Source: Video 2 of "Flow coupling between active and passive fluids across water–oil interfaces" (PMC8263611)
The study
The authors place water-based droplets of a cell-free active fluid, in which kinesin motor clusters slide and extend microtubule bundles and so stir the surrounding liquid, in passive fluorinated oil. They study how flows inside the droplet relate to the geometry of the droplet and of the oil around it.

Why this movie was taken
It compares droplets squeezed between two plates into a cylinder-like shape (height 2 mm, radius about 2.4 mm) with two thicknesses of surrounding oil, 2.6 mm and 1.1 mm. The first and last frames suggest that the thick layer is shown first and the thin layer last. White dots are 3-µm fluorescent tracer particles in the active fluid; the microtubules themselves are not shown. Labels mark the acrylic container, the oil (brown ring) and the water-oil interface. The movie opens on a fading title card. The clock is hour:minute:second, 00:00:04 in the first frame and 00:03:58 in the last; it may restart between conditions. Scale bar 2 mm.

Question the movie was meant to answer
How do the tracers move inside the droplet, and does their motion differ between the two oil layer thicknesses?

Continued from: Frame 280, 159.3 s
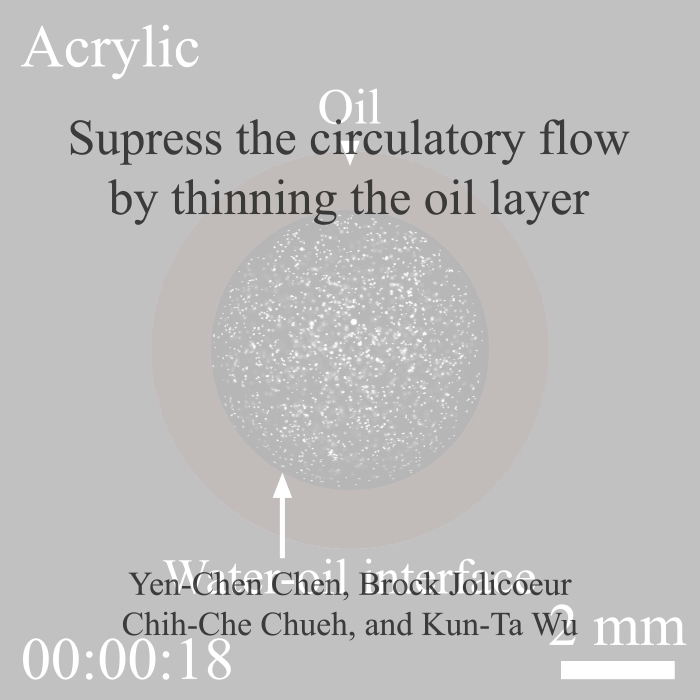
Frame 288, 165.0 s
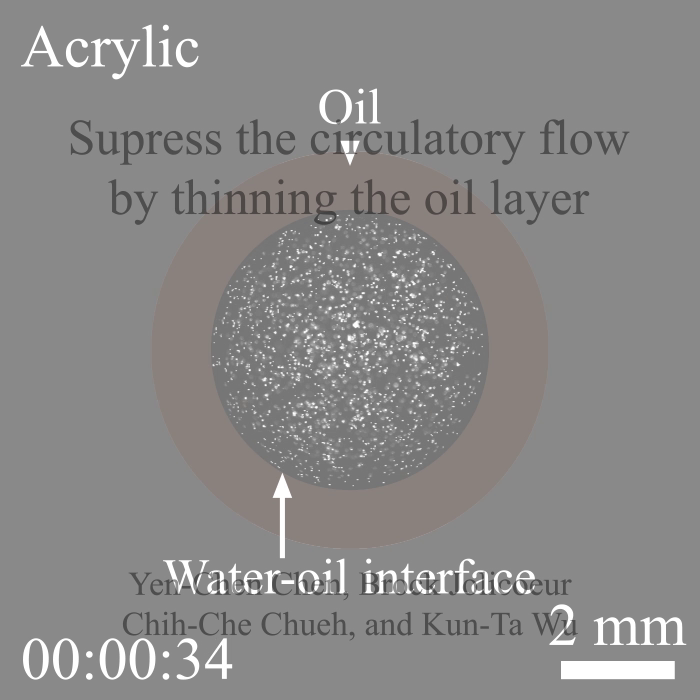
The active fluid keeps stirring the thin-oil droplet without any shared rotation. Over these 16 seconds of clock time the outer tracers still move at about 7 µm per second, but they divide almost evenly between clockwise and counterclockwise, and their average around the centre is close to zero. The bright clump slows to about 4 µm per second, covering 0.07 mm, yet the small tracers in the middle keep moving at about 8 µm per second, so the slowing belongs to the clump and not to the central flow.

A compact tracer group about four-fifths of the way to the rim loosens slightly with no clear travel along the interface, whereas the thick-oil circulation would have carried it about 0.13 mm. Water around it moves partly outward and partly clockwise, as expected between neighbouring eddies. Local stretching, probably driven by extending bundles, can therefore disperse tracers even where no rotation carries them along. The interface remains fixed and round.

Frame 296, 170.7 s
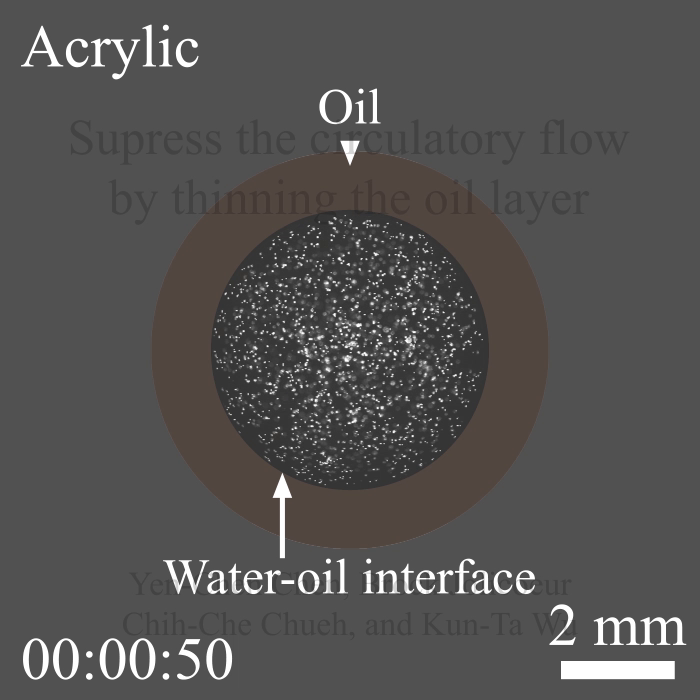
The active fluid in the thin-oil droplet is divided into many eddies over these 16 seconds of clock time. Some regions of the outer water drift clockwise at up to about 3 µm per second and others counterclockwise by as much, so the average around the centre is only about 0.5. Around this time roughly fifteen swirls can be made out, about half in each sense. In a related fluid, extending bundles drive chaotic vortices of this kind (PMC9630547), and here nothing visible brings them into line.

About four-fifths of the way to the rim, the small tracer group becomes compact again and holds nearly the same place. It is not typical of the rim, where other tracers move at about 7-8 µm per second in both senses: rim water is uncoordinated, not still. The clump near the centre creeps only about 0.04 mm, so it too lies in a slow spot among faster neighbours. The interface stays fixed and round.

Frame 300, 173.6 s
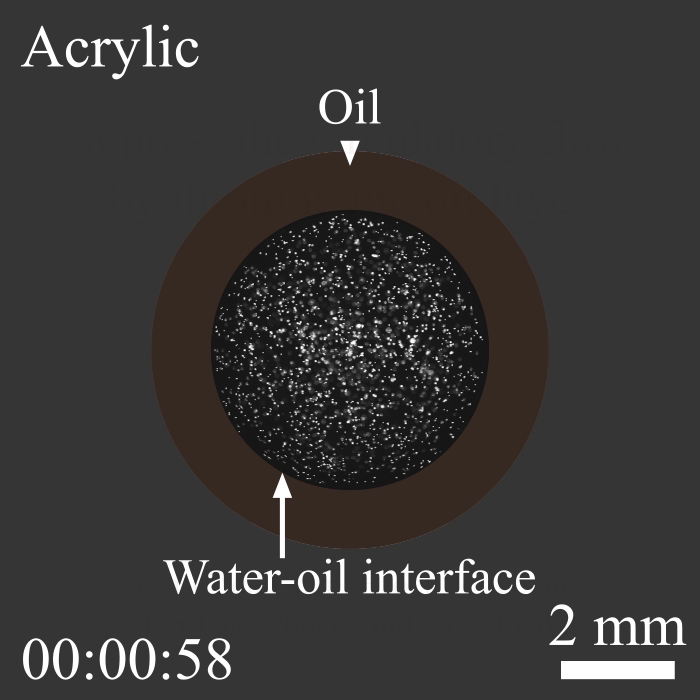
The active fluid is pulling apart the rim tracer group faster than it carries the group along. Over these eight seconds of clock time the group, about four-fifths of the way to the rim, loosens and loses its bright core while hardly shifting. Its tracers therefore feel different velocities, so slow average motion there does not mean still water. Because it dims even as the fading title improves contrast, some tracers have probably also moved out of focus.

The water around the group now drifts counterclockwise at about 3 µm per second, where half a minute earlier it drifted clockwise, so the local eddies are shifting. Across the outer droplet the two senses still nearly cancel: slightly more tracers go clockwise, with an average below 1 µm per second. Bundles probably extending and buckling in different directions would stretch water locally like this without turning the droplet. The interface keeps its round outline.

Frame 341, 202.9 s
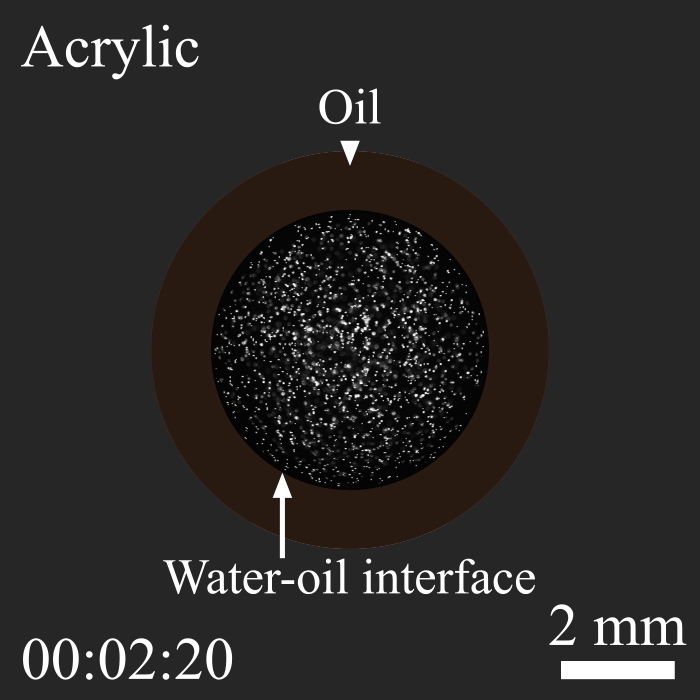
The active fluid is mixing its contents without carrying them round together. Over these 82 seconds of clock time the outer tracers keep moving at about 7 µm per second, yet their average around the droplet's centre is below 1, with the two senses almost equally common. Near the rim the balance is closer still, so a rim tracer is not slow; it simply has no preferred direction. In the thick-oil droplet the same zone advanced counterclockwise at about 8 µm per second.

The eddies themselves are short-lived. In this droplet the pattern of flow keeps only about a third of its likeness after 40 seconds and little after a minute, which is why the tracer groups followed earlier lose their identity. Stirring shows no visible pause, probably as motors keep extending and buckling bundles that then break and re-form elsewhere. Tracers leaving focus would also break up groups, so some dispersal may be vertical. Tracers stay spread to the interface, which remains fixed.

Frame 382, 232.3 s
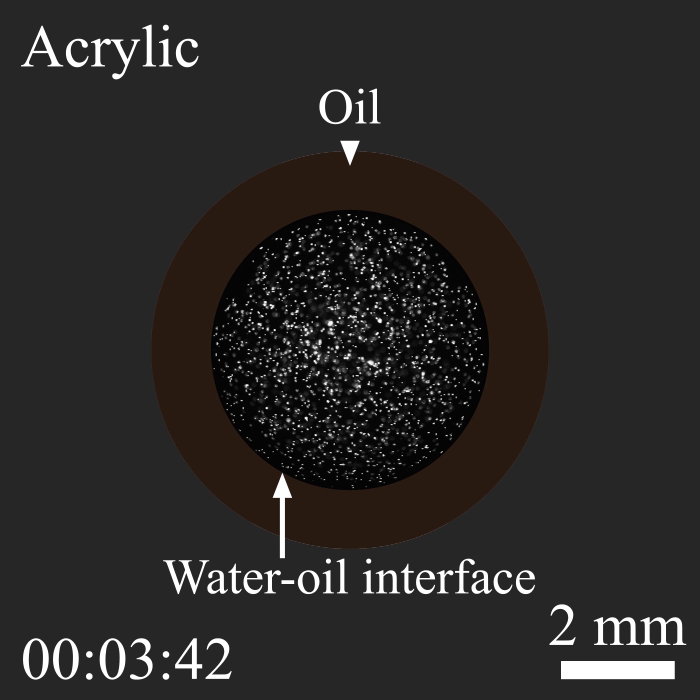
The active fluid keeps reworking the thin-oil droplet with no sign of running down. Over these 82 seconds of clock time its tracers still move at about 7 µm per second in the outer water and 8-9 near the centre. If circulation is suppressed here, exhausted motors are therefore an unlikely reason. More probably, bundles still extend and buckle, but their local pushes fail to line up around the droplet.

The weak mean rotation near the centre changes sense. It begins slightly clockwise and ends counterclockwise at 2-3 µm per second, as one eddy gives way to another. Such a reversal is what shifting local eddies would do, and it shows that brief rotation in one region is not a lasting circulation. The outer ring meanwhile averages almost exactly zero, with half its tracers going each way. A circulation as fast as the thick-oil one would have carried them about 0.6 mm, some 20 degrees, in the same time. Tracers stay spread to the interface, which remains round.

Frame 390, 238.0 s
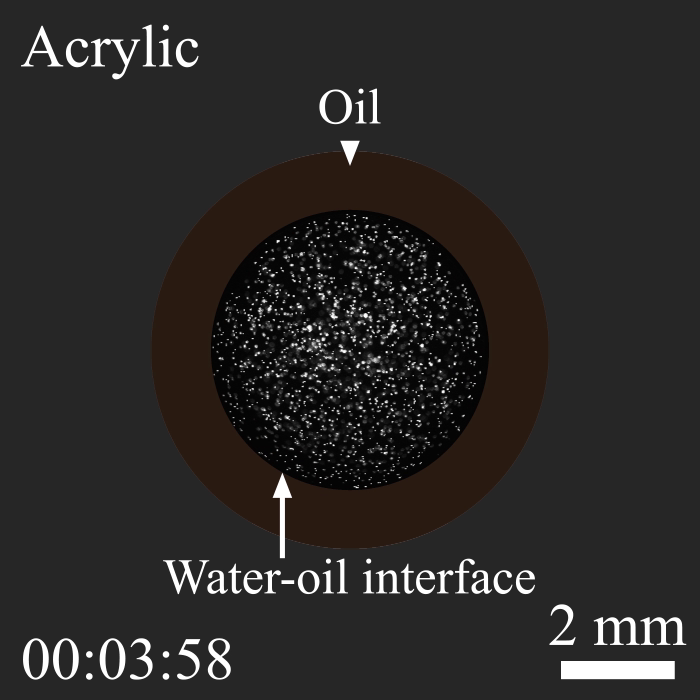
The active fluid moves neighbouring parts of the thin-oil droplet in opposite directions to the end. Two bright particles, each about a quarter of the radius from the centre, can be followed throughout these 16 seconds. One moves clockwise and slightly outward by about 0.14 mm (8-9 µm per second), while its neighbour moves counterclockwise by about 0.26 mm (16 µm per second), so their gap narrows from roughly 0.9 to 0.6 mm. The central water as a whole shows no net inflow, so this approach is local: the particles are probably carried by adjoining eddies, or lie at different depths.

The same disorder extends to the rim. Outer tracers move at about 6-7 µm per second, half in each sense, and well over a dozen swirls of both senses can be made out. Motors therefore still stir this droplet, probably by extending bundles in many directions, but no droplet-wide rotation remains to be seen. That differs clearly from the thick-oil droplet, where nearly nine in ten outer tracers turned the same way. With one droplet at each thickness, the movie shows the difference but cannot by itself prove that oil thickness caused it.

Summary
Kinesin clusters probably use ATP to slide microtubules apart, so that bundles extend, buckle and stir the droplet, while the interface can pass that motion to the oil. Bundles, motors and oil flow are unseen; only tracers report the activity.

In thick oil (about 4-110 s), the outer water circulates counterclockwise throughout, at about 7-9 µm per second between 0.6 and 0.9 of the radius, inside a fixed, round interface. The centre at first has little or slightly clockwise net rotation, then turns counterclockwise too between 51.9 and 81.3 s. A bright clump near the centre moves clockwise, against the ring, by 51.9 s, nearly stalls at 95.6 s and resumes by 104.9 s; it does not represent the droplet.

The clock restarts for the thin-oil droplet (153.6-238.0 s). Its tracers keep moving at about 7 µm per second, but in many eddies of both senses, which rearrange within about a minute. Mean rotation stays near zero in the outer water, and near the centre it reverses between 202.9 and 232.3 s.

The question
The movie answers both parts for these two droplets. With 2.6 mm of oil, nearly nine in ten outer tracers share one rotation that lasts nearly five minutes, about a quarter of a lap. With 1.1 mm, outer tracers divide almost evenly between the two senses and their average is below about 1.5 µm per second. Individual speeds fall less, from about 10 to 7 µm per second in the outer water, so thin oil goes with lost coordination more than lost motion. The droplets measure about 2.3 and 2.4 mm in radius. What remains open is cause: one droplet at each thickness could also differ in age or activity. The caption of the paper's Supplementary Video 3 reports that circulation appears and fades as the oil around a single droplet is thickened and thinned, which would support a causal role.

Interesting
First, the two flows differ in how far and how long water moves together. In thin oil, velocities stop matching within about 0.7 mm and the pattern is largely forgotten in a minute; in thick oil it persists for at least two minutes. I am confident of this. Imaging labelled microtubules with tracers would test whether bundles align around the rim only when circulation persists.

Second, the thick-oil centre joins the ring (51.9-81.3 s) while the ring keeps its speed. I am fairly sure of the change, unsure of the cause: bundles may realign, or a flow at another depth may enter focus. Three-dimensional tracking would separate these.

Third, the circulation weakens steeply toward the interface, to 2-4 µm per second in the outermost tenth of the thick-oil droplet. The interface itself may therefore slide only slowly, which makes its sensitivity to oil thickness puzzling. Confidence is low, because tracers seen there may lie where the curved rim is shallow. Tracers in the oil, beside a motor-free or ATP-depleted control, would show how much motion crosses the interface.

